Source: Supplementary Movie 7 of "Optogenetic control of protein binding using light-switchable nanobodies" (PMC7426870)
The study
The authors insert a light-sensitive protein domain (AsLOV2, which changes shape in blue light) into loops of nanobodies, which are small single-domain antibody fragments, and test whether and how light alters the nanobodies' binding to their targets, in cells and with purified proteins.

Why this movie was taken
It tests one such design against an unmodified protein of the cell itself, actin. A living NIH3T3 mouse fibroblast expresses an anti-actin nanobody carrying the AsLOV2 insertion and fused to the red fluorescent protein TagRFP. The single greyscale channel shows where this nanobody fusion is; actin is not labelled separately. Blue light (450 nm LED) is switched on and off repeatedly during the recording; a blue box at upper right marks when it is on. Images were taken every 20 s for about 60 min by spinning-disk confocal microscopy. The timer reads hh:mm. Scale bar 20 µm.

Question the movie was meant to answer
Does the distribution of the nanobody in the cell depend on blue light, and if so, how quickly, in which direction and how repeatably?

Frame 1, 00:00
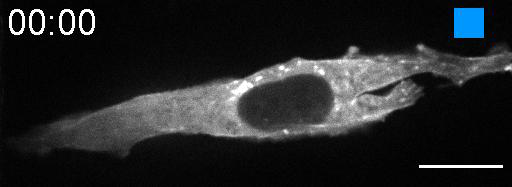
This spindle-shaped fibroblast carries an actin skeleton of stress fibres, a cortex under the membrane and branched networks in protrusions, in exchange with a pool of soluble monomers. The nanobody fusion reports on actin only while it is bound: bound molecules should trace fibres and cortex, and unbound ones should fill the cytosol. In AsLOV2, blue light bonds the flavin to a cysteine and the C-terminal Jα helix undocks and unfolds; in darkness the bond breaks, typically within tens of seconds to a few minutes. Inserted in a nanobody loop, that change could distort the actin-binding surface, and the movie asks whether it does, in which direction and how reversibly.

Blue light is on now, and most of the nanobody looks unbound or bound to monomers, filling the cytoplasm as a fairly even haze. Only faint short streaks in the narrow process and slightly brighter edges and small protrusions hint at filament binding. The fusion is largely excluded from the nucleus, as expected for a protein of roughly 55–60 kDa without an import signal. The bright spots around the nucleus are probably TagRFP accumulating in lysosomes or aggregates. One frame cannot show whether light causes this distribution; the dark phase must test that.

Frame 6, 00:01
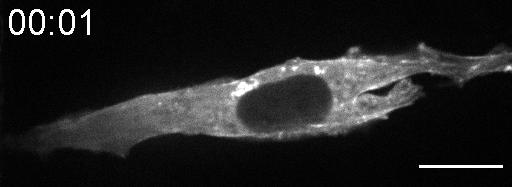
The nanobody stays mostly dispersed through more than a minute of blue light, so its lit-state distribution looks close to a steady balance: while the light is on, the cytoplasmic haze neither builds nor drains appreciably, and the nucleus remains excluded. Illumination may have started before recording, so these frames cannot show how quickly this state was reached.

The light has only just gone off, at most about 20 s before this image, and the nanobody already seems to be starting to rebind. The haze is slightly thinner, by about a tenth, and the cell margin and the streaks in the narrow process look crisper against it. The shift is small but clearly larger than the variation among the lit frames. So quick a start means that some molecules have already broken their flavin–cysteine bond and redocked the Jα helix; most have not, since most of the protein is still cytosolic.

The bright spots beside the nucleus shift and regroup within tens of seconds while the cell outline barely changes. That mobility favours vesicles, probably lysosomes, over fixed aggregates, and it looks unrelated to actin binding.

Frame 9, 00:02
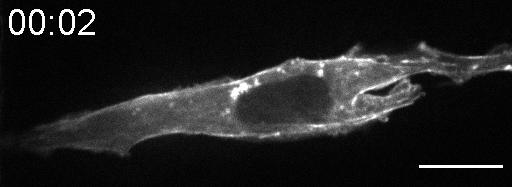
With the blue light off, the nanobody is leaving the cytosol and gathering on actin, so this design appears to bind in the dark and release in light. The cytoplasmic haze thins step by step over about a minute. Meanwhile the cortex sharpens into continuous bright lines along both flanks of the cell, and filament bundles emerge in the narrow process and around the cleft beside it. The first dark image was therefore the start of rebinding.

Uniform bleaching or dimming of TagRFP would leave the contrast between edge and cytosol unchanged, but here that contrast rises at every step, so the label is moving. The nearly unchanged cell outline argues against large-scale actin remodelling. More likely, the nanobody is repopulating filaments that were already there. The gradual pace fits thermal reversion of AsLOV2, with the Jα helix redocking molecule by molecule (wild-type AsLOV2 reverts with a time constant near 55 s; PMC3867380); diffusion across the cell should take only seconds, so it is probably not limiting. Considerable haze remains, so binding may be unfinished. Reversibility still needs the next light pulse.

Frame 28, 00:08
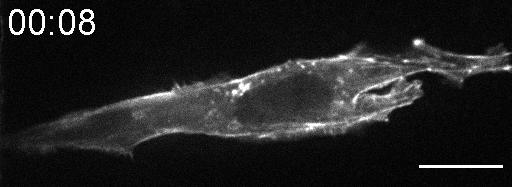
In continued darkness the nanobody approaches a new balance on filamentous actin. The cytoplasmic haze thins further mainly over the first couple of minutes, then changes little, while the cortical lines, the cleft rim and the bundles in the narrow process stay sharply labelled. That fast-then-flat course fits AsLOV2 reverting within a few minutes. The haze that remains probably includes nanobody on actin monomers or fine out-of-focus meshwork, and perhaps a fraction that never binds. The nucleus now stands out less, chiefly because the surrounding cytosol has lost signal; slow nuclear entry cannot be excluded.

The labelled actin keeps remodelling: small spikes appear and persist on the upper flank, the little protrusion below the cleft changes shape repeatedly, and a projection beside the narrow process gains a bright, rounded tip. Dark-state binding therefore does not visibly freeze actin turnover. Shifting spots and faint rings near the nucleus strengthen the vesicle reading. Release by light remains untested from this bound state.

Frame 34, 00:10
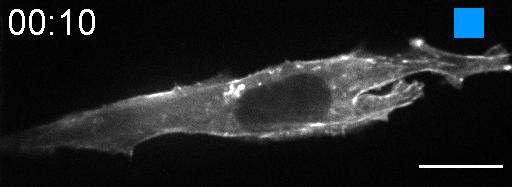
Blue light is now driving the nanobody off actin and back into the cytosol, so the dark-state binding is reversible. Through the rest of the dark phase its distribution held steady, which supports the plateau inferred earlier. Within roughly 20–40 s of illumination, the cytoplasm around the nucleus and along the cell body fills with a smoother haze, the nucleus again stands out as a dark oval, and the fine bundles in the narrow process and the protrusion below the cleft lose contrast.

Image grain also drops at once when the light comes on, apparently because TagRFP itself shines brighter under blue light while each image is scaled to its brightest structures; dark-state conversion and photoactivation by bluer light are known for TagRFP (PMC7160135). Overall brightness is therefore not evidence of release, but edge-to-cytosol contrast is: it drops by about a fifth to a third of its eventual fall in the first lit frame and further in the second.

Release is still partial, since the cortex and cleft rim remain labelled. AsLOV2 typically switches within seconds or less under sufficient light, so nanobody unbinding or light dose probably sets the pace. The cell outline and main bundles barely change, arguing for loss of binding rather than actin disassembly.

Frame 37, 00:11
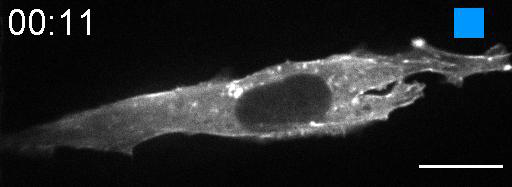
Under continued blue light, the nanobody keeps coming off actin over roughly another minute. The continuous cortical lines along both flanks fade into short segments and dots, the cleft rim softens, and the cytosol brightens evenly toward the tapered end. Edges dimming while the cytosol gains signal means redistribution, which neither bleaching nor a general brightness change would produce. The spread-out pattern now resembles the opening lit frames, supporting the idea that they showed a lit balance.

The cell's outline and protrusions persist with only small shape changes, so the cortex probably remains while its label leaves. Since released protein should mix through the cytosol within seconds, this slower tail probably reflects unbinding, rebinding in dense actin, or incomplete photoactivation. Streaks in the narrow process and its bright tips remain, perhaps from residual binding or thick actin bundles.

The nucleus stays dark, so released nanobody is not visibly entering it. The perinuclear spots stay bright and regroup into a ring-like cluster, as expected for vesicle-held protein outside the actin-binding pool.

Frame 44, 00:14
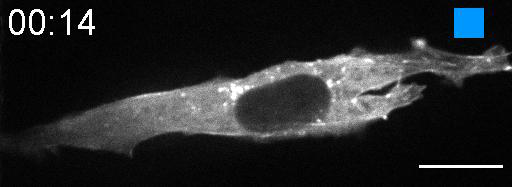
The nanobody keeps leaving actin, but more slowly, and is settling toward its lit balance. Over the first minute or two of this interval the cytosol brightens a little further while short bright stretches of cortex, notably along the flank below the nucleus, lose contrast. After that, haze and edges change little. Release therefore has a fast first phase and a slower tail lasting a few minutes under continuous light, so most of the switch is quick but completion is not. Some label stays on the cleft rim, the streaks in the narrow process and the flanks, so the lit state probably weakens binding rather than abolishing it, although thick actin-rich regions could also hold more cytosol.

The cell's actin-based edge stays active: the cleft narrows and its rim smooths, and a small bright point appears at the corner of the lower protrusion. The perinuclear cluster breaks up and bright spots gather on the nucleus's other side, consistent with vesicle traffic. The nucleus stays dark.

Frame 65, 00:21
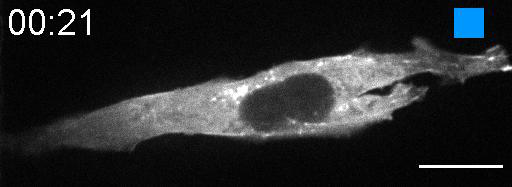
The nanobody has reached its lit balance and holds it: over nearly seven more minutes of blue light the cytosolic haze stays even, and the cortex does not regain its continuous label. AsLOV2 reverts continually in light too, so constant illumination must be re-exciting it fast enough to keep most of the nanobody weakly bound. Streaks in the narrow process and along the flank below the nucleus persist, supporting weakened rather than abolished binding. The nucleus remains dark after more than ten lit minutes, so any entry is slow.

The nucleus itself changes shape. Bright puncta appear at its lower margin around 00:17, and by 00:21 a wedge of cytoplasm indents it there, with a shallower notch opposite. A fold in the envelope, perhaps pressed by cytoskeletal bundles, is plausible. However, the perinuclear vesicles look finer and the rounded tip beside the narrow process fades at about the same time, so a small focus shift may be revealing a different section. Nothing ties this to nanobody release.

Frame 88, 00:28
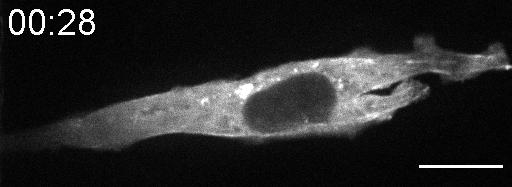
The nanobody holds its lit balance for roughly six more minutes, until the blue light goes off at the very end of this interval. While lit, the cytosolic haze stays even and the cortex regains no continuous label, so repeated excitation keeps binding weak for more than 17 minutes. In the single dark image the distribution is still essentially the lit one: the haze is at most slightly thinner and the flanks have not sharpened. The light probably went off too shortly before it for much AsLOV2 to revert. A segment of rim along the narrow process had brightened in the last lit minutes, so that is probably local actin remodelling and not rebinding.

The actin-based edge stays active throughout: the finger on the narrow process broadens into a rounded lobe, and the lobe below the cleft loses its jagged outline and fills out. Long photoswitching therefore does not visibly stop protrusion.

The nuclear indentation flattens within about two minutes, then returns more shallowly around 00:25 and fades again, all while the light is on. It comes and goes, whether as a fold or through small focus shifts, and is not explained by the light switching.

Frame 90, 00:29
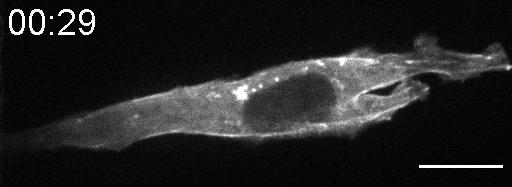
The nanobody is rebinding actin for a second time. Over about 40 s of darkness the cytosolic haze falls in two successive steps. Meanwhile the lower flank fills in toward a continuous cortical line, the upper flank and cleft rim sharpen, and fine bundles reappear in the narrow process. The label returns to the same places as in the first dark phase, at a similar pace, so more than 17 lit minutes have not visibly damaged the switch. This again fits AsLOV2 reverting molecule by molecule and restoring the binding surface.

The cell outline barely changes, so the nanobody is probably repopulating existing filaments rather than following new actin assembly. Edges gain contrast against the cytosol at each step, which general dimming or bleaching could not produce. The perinuclear vesicles keep their signal relative to the edges and regroup, with small ones strung along the nuclear edge, as expected for a pool that does not exchange with actin. Substantial haze remains, so rebinding is probably unfinished.

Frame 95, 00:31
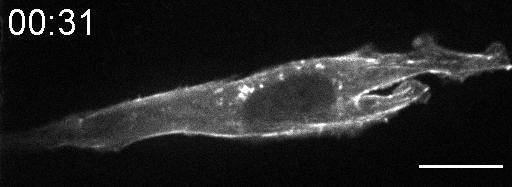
The nanobody continues its second rebinding to actin and is nearing the dark-state pattern. Over about 100 s of further darkness the cytosolic haze thins gradually, with smaller changes toward the end. The flanks, cleft rim and ribs inside the lobe below the cleft stand out more sharply. The rounded lobe on the narrow process now shows a brighter rim around a dimmer interior, as expected when label leaves the cytosol and collects on the cortex. This repeats the slowing course of the first dark phase and again fits AsLOV2 reverting over a few minutes.

The lower cortical line is not uniform: a dimmer gap opens below the rear part of the nucleus and persists, while bright segments remain on either side. Local actin rearrangement or a bundle leaving focus could explain it; general release could not. Short spikes fringe the flank nearby, so the edge remains dynamic while labelled.

The compact perinuclear cluster loosens into separate spots, consistent with continuing vesicle traffic.

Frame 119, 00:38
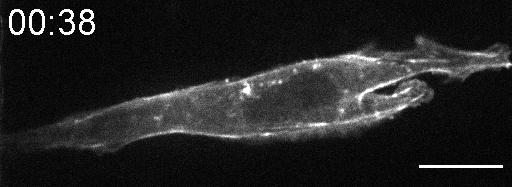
The nanobody has settled into its dark-state balance on actin for the second time. The cytosolic haze thins only slightly over these seven dark minutes, while the flanks, cleft rim and bundles in the narrow process stay sharply labelled. Most rebinding was therefore finished within the first few minutes of darkness, as in the first cycle, and the light-dependent state is repeatable. The nucleus stands out less by the end, probably because the surrounding cytosol has lost signal, though slow nuclear entry or a small focus shift could contribute.

With the switch at rest, the remaining changes belong to the cell. The rounded lobe on the narrow process shrinks to a pointed finger within about two minutes, while the lobe below the cleft loses its jagged end and rounds up. Fine spikes along the lower flank come and go. The cortex thus keeps remodelling with nanobody bound, so binding does not visibly lock it. Vesicles beside the nucleus draw into a tight cluster, with others strung along the nuclear edge.

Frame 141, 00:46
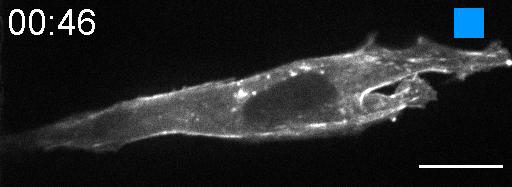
The nanobody stays in its dark-state balance on actin for the rest of the dark phase, then appears to begin a second light-driven release. During those dark minutes the haze barely changes and the flanks and cleft rim stay labelled. With blue light on, the cytosol looks smoother and fuller around a crisper nucleus, while most cortical lines and the cleft rim remain bright. Image grain drops again at the switch, but the contrast between edge and cytosol also falls, by about a quarter of what the first release would predict, so some label has probably already left. One lit frame is still limited evidence; the cortex must fade further to confirm release. The nucleus regains contrast because the cytosol beside it gains signal while the nuclear signal itself hardly changes, which makes slow nuclear entry an unlikely reason for its weak contrast at 00:38.

Actin remodelling continued in the dark. The lobe below the cleft lost its strong inner bundles and broadened, then raised a small spike that reached or overlapped the opposite rim by 00:44, apparently bridging the cleft. The spike on the upper flank also lengthened. These changes began before illumination, so they probably reflect ordinary protrusion, and bound nanobody evidently permits it.

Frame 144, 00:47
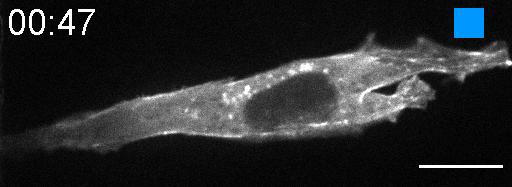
The nanobody is leaving actin for a second time, which confirms the release suspected at 00:46. Over about a minute of blue light the cytosolic haze rises across successive lit frames, slightly at first and then more clearly, so the change in grain at the switch cannot explain it. The cleft rim and both flanks lose contrast against this haze, and the nucleus stays dark, so the released protein is filling the cytoplasm rather than entering the nucleus.

The direction and pace resemble the first release, so the switch still works after two full dark phases. Release remains partial. The lower flank behind the nucleus is still a sharp line, but it has lost at least as large a share of its contrast as the upper flank, roughly three quarters; it stands out because it was among the most strongly labelled stretches before the light came on, and not because it releases more slowly. The cell outline barely changes, again favouring loss of binding over actin disassembly.

The compact vesicle cluster beside the nucleus spreads into an arc of separate spots, consistent with the traffic already seen in both light and dark.

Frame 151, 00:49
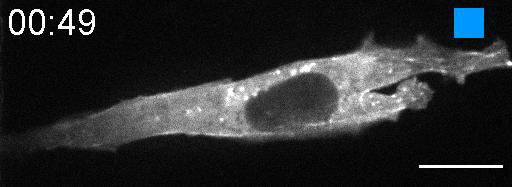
The nanobody continues its second release from actin and now approaches the lit pattern. Over about two more minutes of blue light the cytosolic haze rises further, mostly in the first minute, and evens out toward the tapered end. The line along the lower flank behind the nucleus, still sharp at 00:47, thins and dims gradually. The upper flank loses its bright stretches, slowest toward the tapered end, and the cleft rim and bundles in the narrow process soften. The lower line fades last to the eye mainly because it was so strongly labelled, since by proportion it empties at least as fast as the upper flank. The whole cell shows the same slow tail, which could come from repeated rebinding before escape or from incomplete photoactivation.

That tail repeats the first release. Cytosol gains signal while edges lose it and the outline hardly changes, so the label is again redistributing. Residual streaks fit weakened rather than abolished binding.

The perinuclear vesicles draw into a compact cluster beside the nucleus within about a minute, then loosen again, while the haze changes in one direction only. Their traffic therefore looks independent of the switch.

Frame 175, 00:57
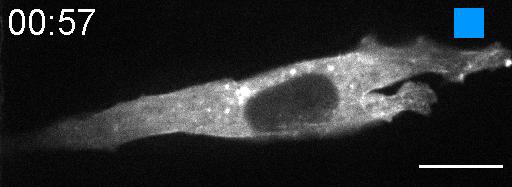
The nanobody has reached its lit balance for the second time and holds it. Under continued blue light the last sharp cortical line, along the lower flank behind the nucleus, loses a little more contrast in the first two or three minutes. After that the cytosolic haze stays even and neither flank regains a continuous label. The same endpoint after two full dark phases shows that the switch is repeatable, with no obvious loss of response. Label persists at the inner corner of the cleft and weakly in the narrow process, again fitting weakened rather than abolished binding, though thicker cytoplasm or membrane folds could contribute at the corner.

The actin-based edge keeps remodelling. The gap between the lobe and the opposite rim widens, so the apparent bridge at 00:44 was at most a transient contact. The lobe's end then spreads, and the upper-flank spike blunts by 00:57. A compact bright point also builds up at the corner of the small protrusion on the lower edge of the narrow process, although the light is on; a growing dense actin focus, perhaps at an adhesion, could hold even weakly binding nanobody. These changes run on while the label pattern elsewhere is steady, so they probably reflect ordinary protrusion and retraction. Perinuclear vesicles keep regrouping, and the nucleus stays dark.

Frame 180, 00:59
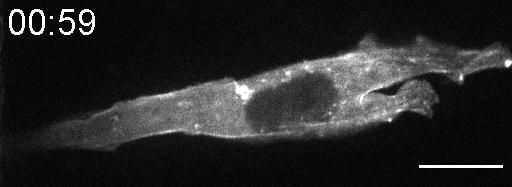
The nanobody begins rebinding actin for a third time, within about 20-40 s of the blue light going off. Until the switch, at about 00:58, it held its lit balance, with an even haze and no continuous cortical label. The cytosolic haze then drops in the first dark image and again in the second, while the lower flank below the nucleus draws into a sharper line, the upper flank brightens in stretches, and fine bundles reappear in the narrow process and along the cleft. The further change between two dark images cannot come from any difference in image quality at the switch.

Label returns to the same sites at a similar early pace, fitting AsLOV2 reversion restoring the binding surface after more than 11 lit minutes. The outline and lobe barely change, arguing against new actin assembly, and edges gain contrast against the cytosol, which general dimming could not produce. The large perinuclear vesicle cluster keeps its place and form, outside the exchange. Substantial haze remains, so this cycle is only starting, but its direction matches both earlier ones: binding in the dark, release in light.

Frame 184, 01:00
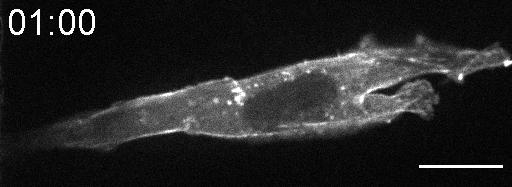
The nanobody continues its third return to actin, confirming that this cycle follows the same course as the earlier two. Over about 80 s of further darkness the cytosolic haze thins from image to image, while the flank toward the tapered end becomes a more continuous line, the inner corner of the cleft brightens, and long bundles stand out in the narrow process. A straight streak just inside the lower edge, beneath the nucleus, also sharpens, probably a stress fibre regaining label. The outline hardly moves, again favouring AsLOV2 reversion and rebinding to existing filaments.

The nucleus loses contrast mainly because the cytosol around it dims. The perinuclear cluster meanwhile breaks into separate bright vesicles, some moving away from the nucleus, as it has done in light too.

Haze remains, so this binding is probably incomplete. Across the recording, three rebindings and two releases ran in consistent directions, each starting within tens of seconds and taking minutes to settle, without obvious fatigue.

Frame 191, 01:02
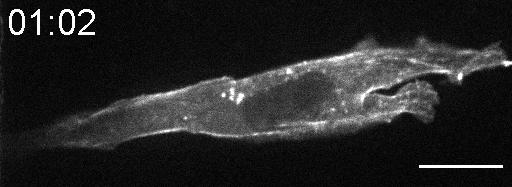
The nanobody is close to its dark-state balance on actin for the third time. Over about two more minutes without blue light, the cytosolic haze changes little beyond a slight thinning. The lower flank behind the nucleus stays a continuous line, and the straight streak beneath the nucleus, the inner corner of the cleft and the bundles in the narrow process keep their label. Most visible rebinding was therefore over within the first few minutes of darkness, as in both earlier cycles, which again fits AsLOV2 reversion. The remaining haze is probably monomer-bound or non-binding nanobody, or unresolved meshwork.

A diffuse, irregular patch beside the lower flank behind the nucleus breaks up and fades within about a minute, while the adjacent cortical line stays bright. That makes general release unlikely; a short-lived actin patch or membrane ruffle, or a structure leaving focus, could explain it. The perinuclear vesicles keep regrouping, and the tip of the narrow process becomes more pointed, so the cell keeps remodelling with nanobody bound.

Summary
The nanobody fusion moves between the cytosol and the fibroblast's actin, and blue light sets the balance. In darkness AsLOV2 probably keeps its Jα helix docked and the binding surface intact, so the nanobody collects on cortex and filament bundles. Light undocks the helix, probably weakening binding, and the nanobody spreads through the cytosol without visibly entering the nucleus.

The movie opened in the lit, dispersed state. The nanobody gathered on actin after the light went off at about 00:01, returned to the cytosol from about 00:10, and held a lit balance until about 00:28. It rebound through about 00:45, was released again from about 00:46, and began a third rebinding at about 00:58 that was nearly settled by 01:02.

Label returned largely to the same flanks, cleft rim and process bundles while the outline changed little at each switch. Reversible binding to persisting actin is therefore likelier than actin assembly and disassembly. Protrusions remodelled throughout.

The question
Yes: the nanobody's distribution depends on blue light, with binding in darkness and release in light. Both changes begin within about 20–40 s and are half complete in about a minute. Rebinding is about 90% done after roughly 2–2.5 minutes, with a time constant of 47–58 s for the cytosolic share, close to wild-type AsLOV2 reversion at about 55 s (PMC3867380). Release is slower overall, 80–90 s, and takes three to four minutes to reach 90%. Three rebindings (00:01, 00:28, 00:58) and two releases (00:10, 00:46) agree, without obvious fatigue.

The movie answers direction and repeatability clearly for this cell, and speed to within its 20 s sampling. TagRFP also dims in darkness and brightens at once in blue light, and each image is scaled to its brightest structures, so only the relative distribution can be trusted. A companion movie, apparently of the same cell, supports the light dependence: with only one half lit, that half loses its cortical label while the other keeps much of its own, and the pattern follows when the light is moved. Release is incomplete. Without an actin label or a light-insensitive control, the movie cannot measure affinity or prove the Jα mechanism.

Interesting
Release has a slow tail, and some bundles keep label in light. Rebinding in dense actin, residual affinity or incomplete photoactivation could explain it; thicker cytoplasm could mimic it. The tail is fairly certain, its cause is not. Varying the light dose, photobleaching recovery in each state and a co-expressed actin marker would separate these.

Protrusions form, spread and retract with the nanobody bound or released; the lobe below the cleft is reshaped repeatedly. The nanobody may disturb actin little, but subtle effects could be missed. I am confident of the remodelling, not of harmlessness. Measuring edge speed and actin turnover across light cycles, with non-binding and light-insensitive controls, would test this.

Bright perinuclear spots regroup in light and darkness, and their arrangement does not follow the switch. They are probably lysosomes holding degradation-resistant TagRFP, as reported for a red fluorescent protein (PMC9385206); this is a moderately confident guess. LysoTracker or LAMP1 co-imaging, or another fluorescent tag, would test it.

